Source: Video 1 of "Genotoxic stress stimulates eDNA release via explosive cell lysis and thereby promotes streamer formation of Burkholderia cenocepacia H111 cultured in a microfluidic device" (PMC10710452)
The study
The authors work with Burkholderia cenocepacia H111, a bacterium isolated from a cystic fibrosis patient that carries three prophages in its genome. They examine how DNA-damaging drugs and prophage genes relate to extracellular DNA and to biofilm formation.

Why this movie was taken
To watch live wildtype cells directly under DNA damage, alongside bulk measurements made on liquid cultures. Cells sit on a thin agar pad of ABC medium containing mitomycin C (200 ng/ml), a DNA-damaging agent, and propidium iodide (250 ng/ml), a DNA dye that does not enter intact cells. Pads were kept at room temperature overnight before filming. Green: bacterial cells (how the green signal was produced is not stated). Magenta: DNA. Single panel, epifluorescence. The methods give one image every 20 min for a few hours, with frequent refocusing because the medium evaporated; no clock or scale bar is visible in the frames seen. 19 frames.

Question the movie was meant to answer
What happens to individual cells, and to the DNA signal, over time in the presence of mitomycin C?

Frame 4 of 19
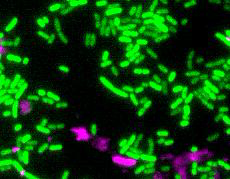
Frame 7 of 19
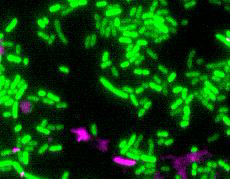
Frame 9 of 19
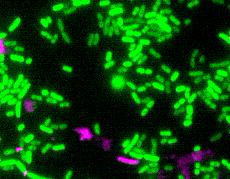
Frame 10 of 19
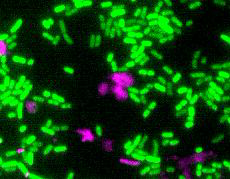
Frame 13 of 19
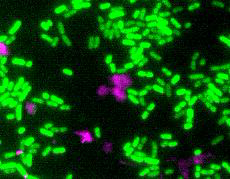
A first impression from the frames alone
A propidium-negative sphere forms near mid-cell, is caught in a sparse time series, and bursts within the next interval. Seen: the long rod is intact in frame 8, a sphere without visible propidium signal in frame 9, and lobed DNA in frame 10. Allowing for field drift, the sphere sits near the middle of the former rod, so both ends drew in. Known: in Pseudomonas aeruginosa such spheres usually explode within about a minute (PMC4834629). Inference: catching a sphere that brief would be lucky at the nominal 20-minute spacing, so this one may have lasted longer. By rough geometry, a rod about three times normal length has as much or more envelope area than a sphere 2.5 rod-widths across. Rounding alone therefore need not stretch the membrane, and further water uptake would be needed to burst it. Longer damaged cells might then make longer-lived spheres. The central position could also point to a breach at or near a blocked division site.

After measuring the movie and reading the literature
Long damaged cell rounds up before bursting
In one movie of bacteria treated with a DNA-damaging drug, a single cell about three times the usual length became a ball with no detectable DNA-dye signal for one frame and had burst into DNA by the next, a known way of dying that this one event cannot time or trace to a breach site.

What cannot be tested comes first. The movie holds one complete event, is nominally sampled every 20 minutes, and has no companion movie, mutant or untreated control. Sphere lifetime, breach position, length dependence and the enzyme responsible are untested.

The event itself is real. A rod about 32 px long, 2.9 times the median of 14 isolated neighbours, is intact in frame 8; a single round body replaces it in frame 9; lobed DNA lies there in frame 10. Registration leaves at most 0.35 px of drift in neighbouring patches.

The round cell excluded propidium as far as these images show: its red level is about 6 of 255, within the range of neighbours, against about 200 one frame later. Its green is kept in frame 9 and lost with the burst, though that sum is clipped. Channel order is not given, so a leak seconds old is possible.

This is the established course of explosive lysis. In P. aeruginosa, rods round up within seconds, exclude a DNA dye and burst; precursors are often long, and some are dividing. The source paper cites this movie for explosive lysis, and none of its six main figures shows this cell. What remains is one example in Burkholderia. It should not be widened to every dying cell: one propidium-positive body in the same field keeps a rod shape as it fades, though it died before filming.

The first reader's inferences are weaker. Most P. aeruginosa round cells last under a minute, but 12 others lasted at least 10-45 minutes or hours. A chance of about 3-10% of catching one per event (my inference) needs no new biology, and the clip may have been chosen for its event.

The spare-membrane argument is not supported. The rod is about five widths long, so a sphere 2.5 widths across has 25% more surface than the rod, not less. A fitted diameter of 12.9 px reverses the sign, and a crude model favours more area in the sphere. The sign is undecided.

On position, the sphere lies within about 2 px of mid-length but a full rod width to the side. The rod is narrower in its middle in 8 of 8 frames, so a dividing or division-blocked cell is plausible. No intermediate was caught, neighbours moved, and even wall digestion also draws both ends inward. The breach site is therefore unknown.

Second-scale imaging of many cells, with wall and membrane dyes and endolysin mutants, would be needed.

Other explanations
1. Longer cells make longer-lived spheres through spare membrane. Needs lifetimes against length for many cells; cannot be run (1 event). The measured geometry does not support it: L/w about 5 gives a rod area of about 5 pi w^2, while a sphere 2.5 w across has 6.25 pi w^2, 25% more. With the FWHM diameter (2.0 w) the sphere is about 4.1 pi w^2, less. A crude blur/clipping model assuming a conserved volume dye gave sphere/rod area ratios of 1.27-1.75. Sign undecided. About 0.06.
2. Breach at or near a stalled division site. For: mid-rod narrowing in 8 of 8 frames, sphere near mid-length; a sideways offset of one rod width could suit lateral extrusion. Against: no intermediate was imaged, uniform wall digestion also draws both ends in, and neighbours moved. About 0.2.
3. Sphere already leaky, propidium missed because channels were taken in sequence or binding lagged. Against: green kept, red at neighbour level. Untestable without acquisition order. About 0.1.
4. Two abutting or dividing sister cells. For: the constant narrowing. Against two separate cells: both halves go together into one sphere with similar clipped green. A dividing pair with shared envelope remains possible. About 0.15.
5. Defocus, drift or an overlying cell. Against: neighbours stay sharp and registered. Under 0.03.
6. Light- or dye-assisted lysis. For: imaging raises lysis frequency in P. aeruginosa. No unlit control. It changes the trigger only.

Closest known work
Nearest, PMC4834629 (opened): P. aeruginosa. Same: rod to round to explosion with DNA release; round cells exclude EtHD-2; precursors often longer, up to 3-4 times; 33 of 156 dividing; a minority last 10-45 min or hours. Left as new here: only one such sequence in MMC-treated B. cenocepacia, at far poorer time resolution.
PMC10896071 (opened): levofloxacin-treated P. aeruginosa; filamentation, septation, spheroplasts before explosive lysis; spheroplasts and explosive lysis absent in recA mutants. Different species and drug.
PMC10865782 (opened): lambda in E. coli; rounding begins at poles with holin, uniformly with a secreted endolysin. Different system; bears on breach site.
PMC8958291 (opened): Paracoccus with MMC; rods explode without becoming round. A contrast.
PMC8372035 (opened): beta-lactam bulging in seconds, swelling over minutes, lysis. Different cause.
PMC13423804 (search result only): weakened E. coli division site hypersensitive to osmotic lysis.

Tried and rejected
Search for other large round green blobs in all frames: it finds the frame 9 sphere; other hits are mostly at fixed places over many frames in or beside dense clumps, a few transient hits were not followed individually. No second sphere was established.
Left-edge DNA signal appearing at frame 3: cut by the border while the field drifts, not usable as a second event.
Round propidium-positive body at the left (15.8 x 12.9 px, frame 1): present from the start, so its origin is unseen.
Propidium-positive rod: counted as evidence against a universal burst, but its death precedes the movie.
Thresholding the sphere below about 160 merges it with neighbours; directional widths and a clipped Gaussian used instead.
Blur/clipping model: rests on assumed blur and gain; does not settle membrane area.

